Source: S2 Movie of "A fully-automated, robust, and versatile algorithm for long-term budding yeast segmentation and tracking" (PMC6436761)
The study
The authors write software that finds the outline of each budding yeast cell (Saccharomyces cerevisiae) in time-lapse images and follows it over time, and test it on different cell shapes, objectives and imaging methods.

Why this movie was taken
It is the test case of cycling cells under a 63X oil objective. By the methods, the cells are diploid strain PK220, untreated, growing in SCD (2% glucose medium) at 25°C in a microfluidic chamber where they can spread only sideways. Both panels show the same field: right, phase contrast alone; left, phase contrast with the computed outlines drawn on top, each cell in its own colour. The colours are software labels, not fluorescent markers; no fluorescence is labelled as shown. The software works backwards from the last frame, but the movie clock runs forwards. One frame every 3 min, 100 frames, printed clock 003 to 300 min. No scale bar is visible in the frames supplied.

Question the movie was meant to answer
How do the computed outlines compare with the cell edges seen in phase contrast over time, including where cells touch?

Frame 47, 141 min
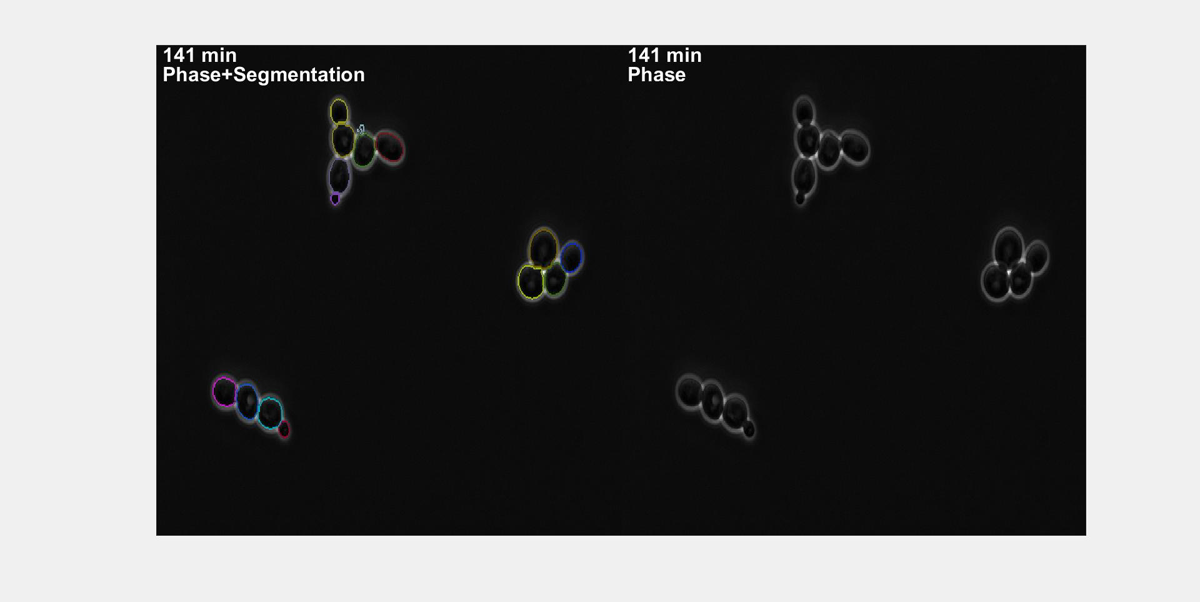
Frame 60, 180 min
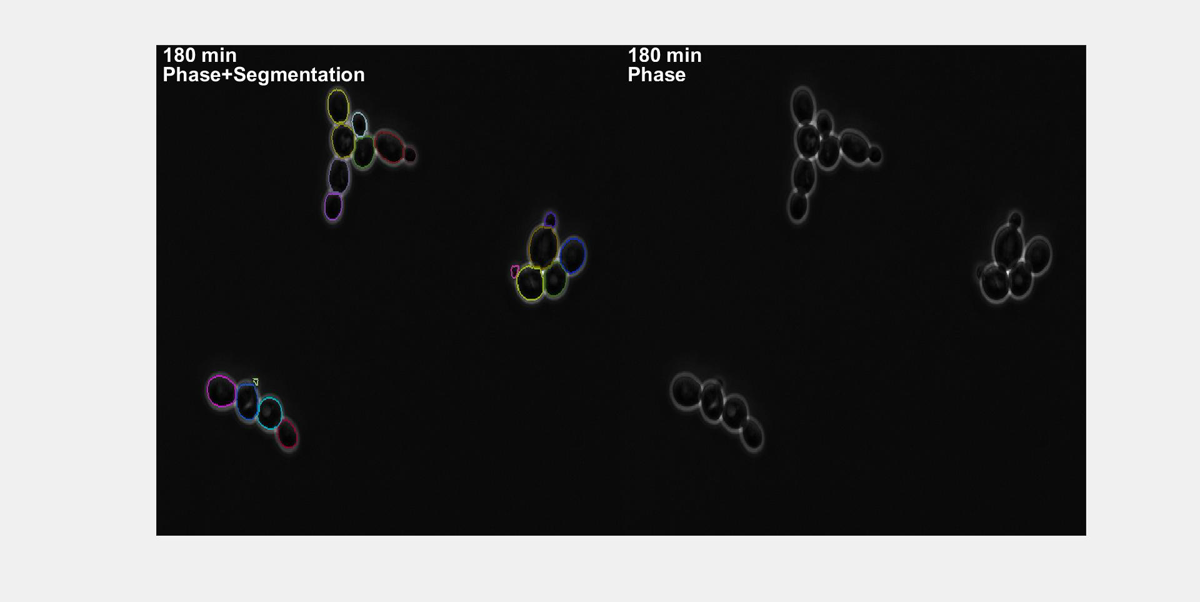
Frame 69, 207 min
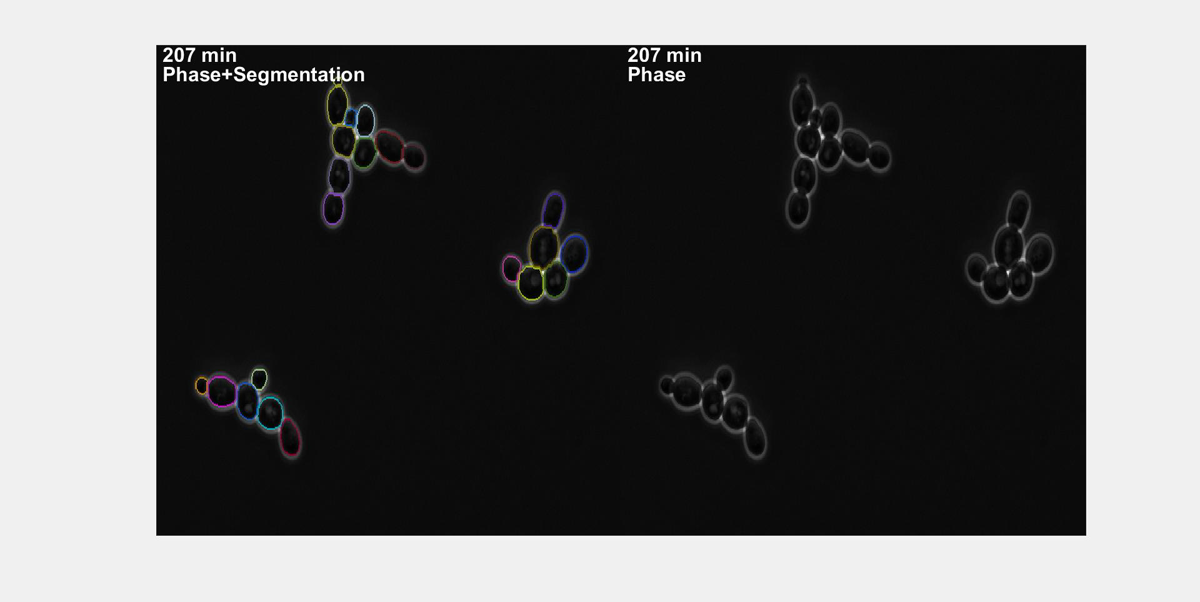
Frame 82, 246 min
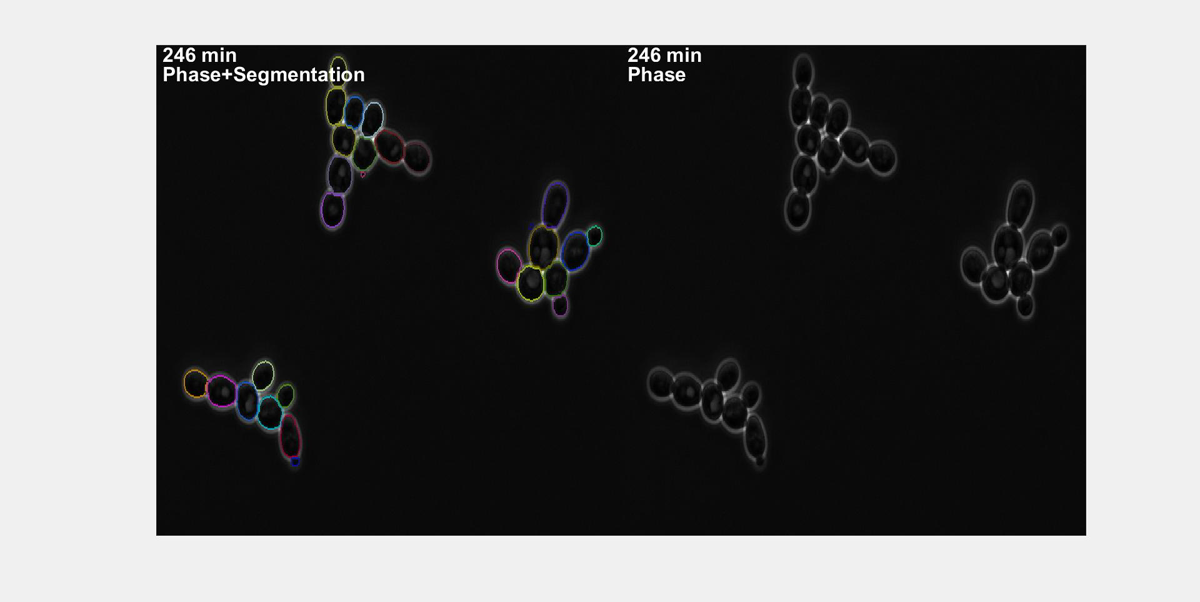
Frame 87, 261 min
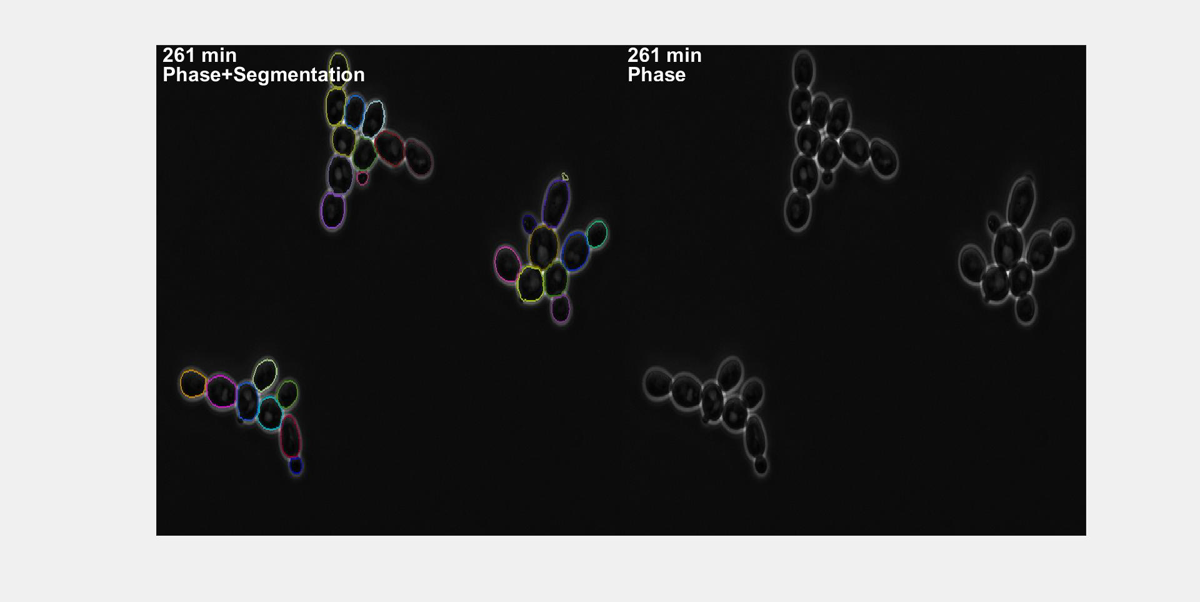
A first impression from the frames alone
A mother and her full-grown bud both stop budding while the mother swells: possibly an arrest before division, not a long G1. Seen: this daughter buds at about 129 min. The bud grows towards her size, then neither body makes another bud that can be assigned with confidence by 300 min (about 170 min), although neighbours rebud every 80-120 min. Her body grows by about half over this period. A small bud beside her at 291-300 min lies against both her and the founder, and probably belongs to the founder. Established: two large attached bodies that both fail to rebud while enlarging is the classic look of a mitotic or checkpoint arrest; slow G1 cells or cells past division can look the same in phase. Inference: the notes favoured a prolonged G1, but the silence of both partners fits failure to complete mitosis at least as well. In an untreated culture this would be a spontaneous arrest in one sublineage.

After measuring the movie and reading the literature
Yeast mother and bud both stop budding
In an untreated yeast colony, one mother and her full-grown bud (1 pair) both made no new bud for about 170 minutes while the mother's outline grew by 43%, and this phase-contrast movie cannot decide whether they divided late or divided on time and then waited.

First, what could not be tested: whether this pair had divided. That needs a nucleus, spindle, septin or Whi5 signal, and the movie has none.

What is seen is one mother-bud pair. The lower-arm daughter of the upper group buds at about 129 min, and neither she nor her bud makes another visible bud by 300 min. Both outlast all 14 complete mother intervals (mean 101 min) and all 13 complete first-bud times (mean 117 min) in the field (hand-read), although against the slowest centre-group pair (about 162-167 min) the margin is only minutes. The doubtful late bud breaks the founder's halo, leaves the daughter's intact, and fits the founder's schedule, so it most likely belongs to the founder. The mother's outline grows 43%. Other mothers change by -2 to +9%, except another slow one, C_grn, at +22%.

The first reader proposed an arrest before division. I used the look of the bud neck as a rough test. The silent pair keeps a plain grey neck until 291 min, and a dark band crosses it in the last three frames, 294-300 min. No other tracked junction newly darkens so far then, so a general focus shift is unlikely. This would suit a late division now finishing. But the test is weak. Of 11 pairs that must have divided because the mother rebudded, 7 changed within 24 min of rebudding, 3 kept a plain neck well past it and 1 could not be read. Some young buds also triggered it. The mother's renewed growth from about 190 min equally suits a division near 210 min and a long G1 in both cells. I put late division at 45%, long G1 at 40%, lasting arrest at 8% and a missed bud at 7%. Cause is untested.

The pair is not wholly isolated. Two centre-group pairs are slow in both partners (147-167 min) but rebud, so this may be the end of a spread in this field. No other movie served as a control: the 40X lineage assignment failed and the bright-field movie was not scored.

The paper reports segmentation only. Figures 1, 2, 4, 6, 7 and 10 and the searched passages of text and S1 give no bud intervals. The nearest paper opened, PMC8502270, finds long cycles extremely rare in telomerase-positive cells, with a 180-min threshold that this censored pair does not reach. What is left as new is one unmarked example of a known kind. If Whi5-mKOk was recorded here, it could decide between the two leading readings.

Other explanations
1) Division on time, then a long G1 in both cells, about 40%. For: DAU's body resumes growth from about 190 min, while 17 comparison mother windows stay within -2 to +9%, and bright vacuole enlarges; 3 of 11 divided pairs kept a plain neck. Against: both partners delayed although above the size at which neighbours bud; late neck band. A G2/M-delayed pair also swells, so growth does not decide.
2) A lasting mitotic arrest continuing past 300 min, about 8%: the dark band may be unrelated to division.
3) Missed bud, or the doubtful bud belongs to DAU, about 7%. Against: continuous DAU halo and one-layer chamber.
Ordinary tail of cycle times is compatible with 1 and with the best explanation: 2 centre-group pairs run 147-167 min.
Tracking or display artefact: silence is read from the raw phase panel, so unlikely; background dims early in the movie but not at the neck change.

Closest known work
Nearest: PMC8502270 (opened, passages): single lineages with a 180-min threshold (mean+3SD); long cycles extremely rare in telomerase-positive cells (2418 cycles). Same: sporadic long cycles. Different: our 1 pair is censored at 168-171 min, below that threshold, in other strain and conditions, without a septin marker. Left as new: only this one example, with both partners silent and the mother swelling.
PMC4503340 (opened, passages): reversible delays in telomerase-negative lineages, neck marked by Cdc10.
PMC2194624 (opened, passages): wild-type division about 78 min at 32°C and noisy unbudded intervals, which favours the long-G1 rival.
PMC6303054 (opened, one passage): fixed bud-duration timer.
PMC1459270, PMC5286211, PMC7876276: abstracts only.

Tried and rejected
Neck change as a division clock: 7 of 11 calibrating pairs agree, 3 fail, 1 unusable, and some young buds give false positives, so it is only weak evidence. Mother-bud angle: not discriminating (DAU-BUD steady at 101-103 degrees, but so is the divided L_cy-L_red). Vacuole brightness: rises late in many neighbours. S1 automated lineage: rejected. Colour-saturation outlines failed; the first watershed gave no output. The a check tracker merged C_org into C_yel and dropped L_mb2, which were timed by eye.

